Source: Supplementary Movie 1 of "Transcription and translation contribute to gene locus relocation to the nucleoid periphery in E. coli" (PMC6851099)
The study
The authors mark a chosen chromosomal gene with a fluorescent DNA-binding protein, switch on its transcription with IPTG, and measure where the gene lies in the cell, chiefly along the short axis. They compare transcription by E. coli RNA polymerase and by T7 RNA polymerase, with and without translation of the mRNA.

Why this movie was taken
It is a representative live-cell time-lapse of the lacZ locus after IPTG induction at 24 °C. lacZ is transcribed by the cell's own RNA polymerase. Twelve tetO repeats sit downstream of lacZ, and TetR-eYFP bound to them appears as a fluorescent spot (yellow in the frames); the grey cell image is probably phase contrast. A cell may carry more than one spot. Single panel; clock in min:sec, starting at 00:00; 75 frames, interval not stated. Scale bar 1.5 µm. The nucleoid is not labelled. The last frame supplied looks striped and may be corrupted.

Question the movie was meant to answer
Where in the cell is the lacZ locus after IPTG is added, and does its position change over time?

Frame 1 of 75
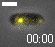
A single E. coli cell, about 3 µm long, carries its lacZ gene on a chromosome folded into a nucleoid, which is unlabelled here. Without inducer, the Lac repressor sits on the operator and blocks RNA polymerase. IPTG binds the repressor and loosens its grip, so polymerase can transcribe lacZ while ribosomes load onto the emerging mRNA. In other work, ribosomes and polysomes are largely excluded from the dense nucleoid core, so a gene loaded with polymerases, RNA and ribosomes might be drawn toward the nucleoid edge. The movie probes this by following TetR-eYFP on tetO sites beside lacZ; the spot reports where the gene is, not whether it is being transcribed.

At 00:00 one compact focus marks a lacZ locus, or sister copies too close to resolve, roughly a third of the way along the cell and only about 0.1 µm off its long axis. That fits a place within the nucleoid, though a locus at its upper or lower surface would project to the same spot. The dimmer haze is probably unbound TetR-eYFP plus blur; the weak patch near the opposite pole could be a second, out-of-focus copy or free protein. One frame cannot show whether transcription has begun.

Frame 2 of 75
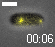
The lacZ locus is probably just jiggling with its surrounding chromosome. Over 6 s the main TetR-eYFP focus shifts by less than about 0.1 µm and stays close to the long axis. In other work, bacterial loci wander about this far in seconds as the crowded, elastic nucleoid tugs on them, so the shift is no evidence of movement toward the nucleoid edge. RNA polymerase would need a minute or more to traverse the roughly 3-kb lacZ gene, leaving little time for an expression-driven response if 00:00 is close to IPTG addition.

The main focus is dimmer and more ragged, probably from photobleaching, a change in focus or few photons; separating sister copies cannot be excluded. Near the opposite pole, the weak patch remains in place and is now compact, making freely diffusing protein less likely. It could be a second lacZ copy near the nucleoid's end, or a polar TetR-eYFP aggregate; continued tracking may tell.

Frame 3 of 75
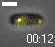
The lacZ locus is still jostling with the chromosome around it, and this step runs along the cell rather than outward. The main TetR-eYFP focus moves about 0.15 µm toward its nearer pole in 6 s while its offset from the long axis barely changes. The distal patch shifts slightly the same way, so a little of this may be whole-cell drift, but the distance between the two signals grows by roughly 0.1 µm. Steps of that size fit the thermal and ATP-dependent jiggling measured for other E. coli loci, and at 12 s they say nothing about a response to IPTG.

The main focus is bright and compact again, so photobleaching, which is largely irreversible, does not explain its earlier dimming; motion in and out of focus or during the exposure is more likely. Nor have sister copies visibly separated. The patch near the opposite pole persists but is dimmer and elongated, so whether it is a second locus or a polar aggregate remains open.

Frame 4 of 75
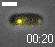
The lacZ locus takes its first clear step across the cell: over 8 s the TetR-eYFP focus shifts about 0.1 µm toward one side wall, with almost no lengthwise movement. The distal patch does not move with it, so whole-cell drift is an unlikely cause. The step is still no larger than the earlier lengthwise one, so random chromosome jostling is enough to explain it. If 00:00 is close to IPTG addition, the first polymerases at 24 °C would probably have copied at most a few hundred bases, giving little polysome load to draw the gene outward. Only a sustained offset would suggest that.

The TetR-eYFP haze sits off-centre in the cell outline, toward the same side, so the two images may be misaligned; my earlier offsets from the long axis are therefore less certain than stated. The distal patch is broader and dim, about 0.3 µm from the pole, leaving a defocused locus or polar aggregate possible.

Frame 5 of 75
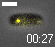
The lacZ locus does not hold last interval's sideways step. Over 7 s the TetR-eYFP focus slides about 0.1 µm along the cell toward its nearer pole and drifts roughly 0.05 µm back toward the long axis. The cell outline stays put, so the locus is moving within the cell. The partial return suits a gene tethered in an elastic, crowded nucleoid, where neighbouring DNA tends to pull a displaced segment back, but it is close to the localisation error and one reversal cannot establish this.

Two lengthwise steps have now carried the locus to about a quarter of the cell length from that pole. This could be slow wandering of the local chromosome domain; without a nucleoid label, its distance from the nucleoid's end is unknown. Nothing here indicates a transcription-driven outward shift.

The distal TetR-eYFP signal has lost its compact shape and become a faint arc, which fits defocus, motion during exposure or few photons, and leaves its identity open.

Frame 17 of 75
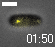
The lacZ locus has ranged widely but kept no new position over the past 83 s. Lengthwise, the TetR-eYFP focus swings almost 0.4 µm toward midcell between 00:27 and 00:42, then works back to about a quarter of the cell length from its nearer pole. It also makes one quick outward excursion, from about 0.15 to 0.35 µm off the cell's axis at 00:34, but is back near 0.2 µm 8 s later and 0.1 µm off at 01:50. Excursions that reverse within seconds suit a gene held loosely by the surrounding chromosome, with no lasting outward relocation yet. In growing cells mRNA elongation averages about 25 nucleotides per second (PMC4332155); at 24 °C the first polymerases probably need 2–3 minutes or more to finish lacZ, so if IPTG arrived near 00:00, ribosome-loaded mRNA may still be building up.

The focus has flickered and is now dimmer and wedge-shaped, probably from defocus, motion and some bleaching; sister copies are not resolved. The distal signal barely moves while the locus wanders, which slightly favours a polar aggregate or free TetR-eYFP in the pole over a second locus.

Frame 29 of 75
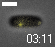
The lacZ locus moves toward the side of the cell and stays there, the first sustained outward displacement in this movie. It has shifted about 0.25 µm toward midcell by 01:57, then moves outward: the TetR-eYFP focus lies about 0.2 µm off the outline's long axis at 01:57–02:11, 0.4 µm at 02:18 and 0.5 µm by 02:46. The largest step, about 0.17 µm, takes 7 s. The locus remains roughly 0.3–0.5 µm out through 03:11. The distal signal makes no matching sideways shift, so image misalignment or whole-cell drift cannot explain the movement. The TetR-eYFP haze does sit about 0.25 µm off the outline toward the same side, however, so the outward change is firmer than the distance to the wall.

If IPTG arrived near 00:00, the timing suits a gene now carrying several polymerases and ribosome-loaded mRNAs, which the nucleoid core would tend to exclude. Chromosome wandering remains possible, as does a locus already at the nucleoid's upper or lower surface travelling around it; one cell without an uninduced control cannot separate these.

The focus is dimmer, probably from bleaching or defocus. The persistent distal signal remains unidentified.

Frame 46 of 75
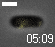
The lacZ locus has settled off to the side of the cell, where it jiggles about a new, outer position. From 03:11 to 05:09 the TetR-eYFP focus averages about 0.4 µm off the outline's long axis, mostly between 0.33 and 0.5 µm, and a little over a third of the cell length from its nearer pole. It dips inward once, to about 0.2 µm at 04:11, and is back at 0.5 µm 15 s later. Before the move it averaged about 0.15 µm, so the whole range of jiggling has shifted outward. In other work E. coli loci explore their full radial range within about 2 minutes (PMC11538341), so remaining out this long makes ordinary wandering less likely, though not excluded.

If IPTG arrived near 00:00, successive polymerases have probably had time to maintain ribosome-loaded mRNA on the gene, keeping it toward the outside of the dense nucleoid core. β-Galactosidase is soluble, so its own synthesis should not tether the gene to the membrane; co-transcribed lacY could, if intact in this strain. The inward dip and return argue against a rigid anchor.

The focus is dimmer and spread at 05:09, probably from bleaching plus defocus or motion; this does not report transcription level. The distal signal stays at its pole, unidentified.

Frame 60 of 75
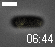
The lacZ locus stays toward the side of the cell for most of this interval, then lies further inward at its last two timepoints. From 05:09 to 06:31 the TetR-eYFP focus averages about 0.4 µm off the outline's long axis, between 0.3 and 0.53 µm. It then lies about 0.33 µm off at 06:38 and 0.2 µm at 06:44, about a third of the cell length from the nearer pole throughout. An inward swing to 0.3 µm at 05:51 had already reversed by 05:57, so the final inward position may be another swing of the same kind. The distal signal makes no matching shift, so whole-cell drift is unlikely.

The gene is therefore probably held in its outer position only loosely, not anchored. Loss of its polysomes within 13 s seems too fast, so chromosome jostling is likelier. The locus could also slide around the nucleoid toward its upper or lower surface, appearing nearer the axis without entering the core.

The focus briefly becomes two to three times brighter at 05:37 while the haze barely changes, so its dimness is not all irreversible bleaching; it may have come into focus or paused during the exposure. It is very faint by 06:44, and two weak timepoints do not establish a return.

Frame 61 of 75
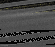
The lacZ locus is back at an earlier moment, because the movie repeats itself here. The striped image is a second copy of 05:09 with its rows out of register; realigned, it shows the same cell and a clock reading 05:09. The TetR-eYFP focus again lies almost 0.5 µm off the outline's long axis, about a third of the cell length from the nearer pole, with the distal signal in its usual place. It adds no new time, so whether the inward position at 06:38–06:44 was a real return remains unanswered.

The record to 06:44 shows a locus that averaged about 0.15 µm off axis for nearly two minutes, moved outward between about 02:03 and 02:46, and then averaged about 0.4 µm until 06:31. If IPTG arrived near 00:00, this is what exclusion of a polysome-loaded gene from the nucleoid core would probably produce, but chance wandering of the chromosome in one cell could do the same. The TetR-eYFP haze extends past the cell outline on that side, so the outward change is more secure than the absolute distances from the axis or wall.

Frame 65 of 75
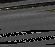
The lacZ locus stays in its outer position through these images, which repeat 05:15 to 05:37 in the same striped form. With the rows realigned, the TetR-eYFP focus lies about 0.35–0.4 µm off the outline's long axis at all four times while moving about 0.1 µm toward midcell. The gene thus slides along the cell without losing its sideways displacement, as expected if it is free to jiggle but kept from the cell's middle.

The focus becomes two to three times brighter at 05:37, with little change in the haze. The lettering also brightens in this copy, but in the first showing of 05:37 it does not, so display scaling cannot explain the brighter focus. The locus probably came into focus or moved less during that exposure, which means its earlier dimness was partly defocus or motion. Brightness says nothing about transcription.

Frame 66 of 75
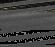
The lacZ locus takes a lengthwise step while keeping its place toward the side of the cell. This image repeats 05:43; with its rows realigned, the TetR-eYFP focus lies almost 0.2 µm closer to its nearer pole than at 05:37, but only about 0.04 µm closer to the long axis, still about 0.36 µm out. A step this size in 6 s fits chromosome jostling like that seen before the outward move, so the gene's lengthwise freedom seems little reduced in its outer position.

The focus dims again by almost half while the haze changes less. The first showing of 05:37 and 05:43 has constant lettering and the same dimming, so the cause is probably movement out of focus or during the exposure, not display scaling. Neither brightness change tells us about transcription.

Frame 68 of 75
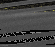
The lacZ locus swings across the cell and back out. These images repeat 05:51 and 05:57; with their rows realigned, the TetR-eYFP focus moves from about 0.36 to 0.3 µm off the outline's long axis at 05:51, then out to almost 0.5 µm at 05:57, a step of about 0.17 µm in 6 s. Its position along the cell barely changes, so this motion is almost purely sideways, and the distal signal does not share it.

The outward step is as large as the biggest one in the original move to the side. A single step therefore says little; the evidence for relocation is the shifted average. Returning to the outer position after an inward swing suits a gene jostled by the chromosome but kept from settling in the middle, perhaps because its polysomes do not fit into the nucleoid core. These two times cannot test that cause.

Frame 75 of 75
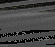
The lacZ locus is still toward the side of the cell until 06:31 and then lies nearer the long axis, in images that repeat 06:04 to 06:44 and end the movie at 06:44. With the rows realigned, the TetR-eYFP focus lies about 0.4–0.5 µm off the outline's axis through 06:31, then 0.33 µm at 06:38 and 0.2 µm at 06:44. This is a second showing of the same exposures, so it neither confirms nor extends the possible return. The focus fades, partly recovers and fades again, so defocus or motion adds to bleaching.

The movie's answer therefore rests on one run from 00:00 to 06:44: the gene averaged about 0.15 µm off axis for almost two minutes, moved outward by 02:46, and averaged about 0.4 µm until 06:31. Exclusion of its polysomes from the nucleoid core is a plausible cause, if IPTG arrived near 00:00. Separating that from chance chromosome wandering needs many cells, an uninduced control and a nucleoid label.

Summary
In *E. coli*, IPTG loosens the Lac repressor's grip on the operator, so RNA polymerase can transcribe lacZ while ribosomes load onto the emerging mRNA. In fast-growing cells ribosomes are largely excluded from the nucleoid (PMC4488752), so a polysome-loaded gene might be drawn outward. TetR-eYFP beside lacZ reports the gene's position but not its transcription.

In this cell the locus averaged about 0.15 µm off the outline's long axis from 00:00 to 01:50. It jostled with the chromosome, swinging almost 0.4 µm lengthwise and once, at 00:34, to 0.35 µm sideways, but returned within seconds. Between about 02:03 and 02:46 it moved outward to 0.5 µm, then averaged about 0.4 µm until 06:31, with inward swings at 04:11 and 05:51 that reversed. It lay at 0.33 and 0.2 µm at 06:38 and 06:44, when the focus was very faint. The signal at the opposite pole made no sideways shift, so whole-cell drift cannot explain the move. Frames 61–75 are not new times: they repeat 05:09–06:44 with their rows out of register and show the same positions.

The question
The movie answers this. After 00:00 the lacZ locus lies near the cell's middle, about a quarter to almost two fifths of the way along the cell (frames 1–17). It moves toward one side in frames 19–25 and stays there, about 0.25 µm further out on average, through frame 58 (06:31). So its position does change, chiefly along the short axis. A return in frames 59–60 is possible but unproven. The TetR-eYFP haze sits about 0.25 µm off the cell outline toward the same side, so the images are probably misaligned. Relative to the haze the locus went from just on one side of the midline to about 0.15 µm on the other, and its closeness to the wall is uncertain. The cause is not shown: polysome exclusion fits, but chance chromosome wandering could look the same in one cell. The movie lacks an uninduced control, a nucleoid label and a certain IPTG time.

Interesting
1. The locus seems to wait about two minutes, then shift. If IPTG arrived near 00:00, the gene may need several polymerases and ribosome-loaded mRNAs before it is excluded. In the paper's second movie, a cell with two foci, one focus goes from near the axis to about 0.3–0.5 µm out by 02:18–03:31 while the other stays near the axis. Two cells are few, so confidence is low. Tracking the locus with labelled lacZ mRNA in many cells, with and without translation inhibitors, would test this.

2. The outer position looks loosely held but persistent. The gene still swings inward and back within seconds, yet stays displaced for about four minutes; in other work loci explore their full radial range in about two (PMC11538341). It could be kept out of the nucleoid core without being anchored, or slide around the nucleoid surface. Confidence is moderate that it persists, low on the cause. Three-dimensional tracking with a nucleoid label and a brighter, more stable marker would help.

3. A weak TetR-eYFP signal persists at the opposite pole and does not share the sideways shift. It could be a polar aggregate, free protein, or a second lacZ copy that did not respond. Its persistence is fairly certain; its identity is not. TetR-eYFP in cells lacking tetO, anhydrotetracycline to release bound TetR, and a second-colour marker near lacZ would distinguish these.

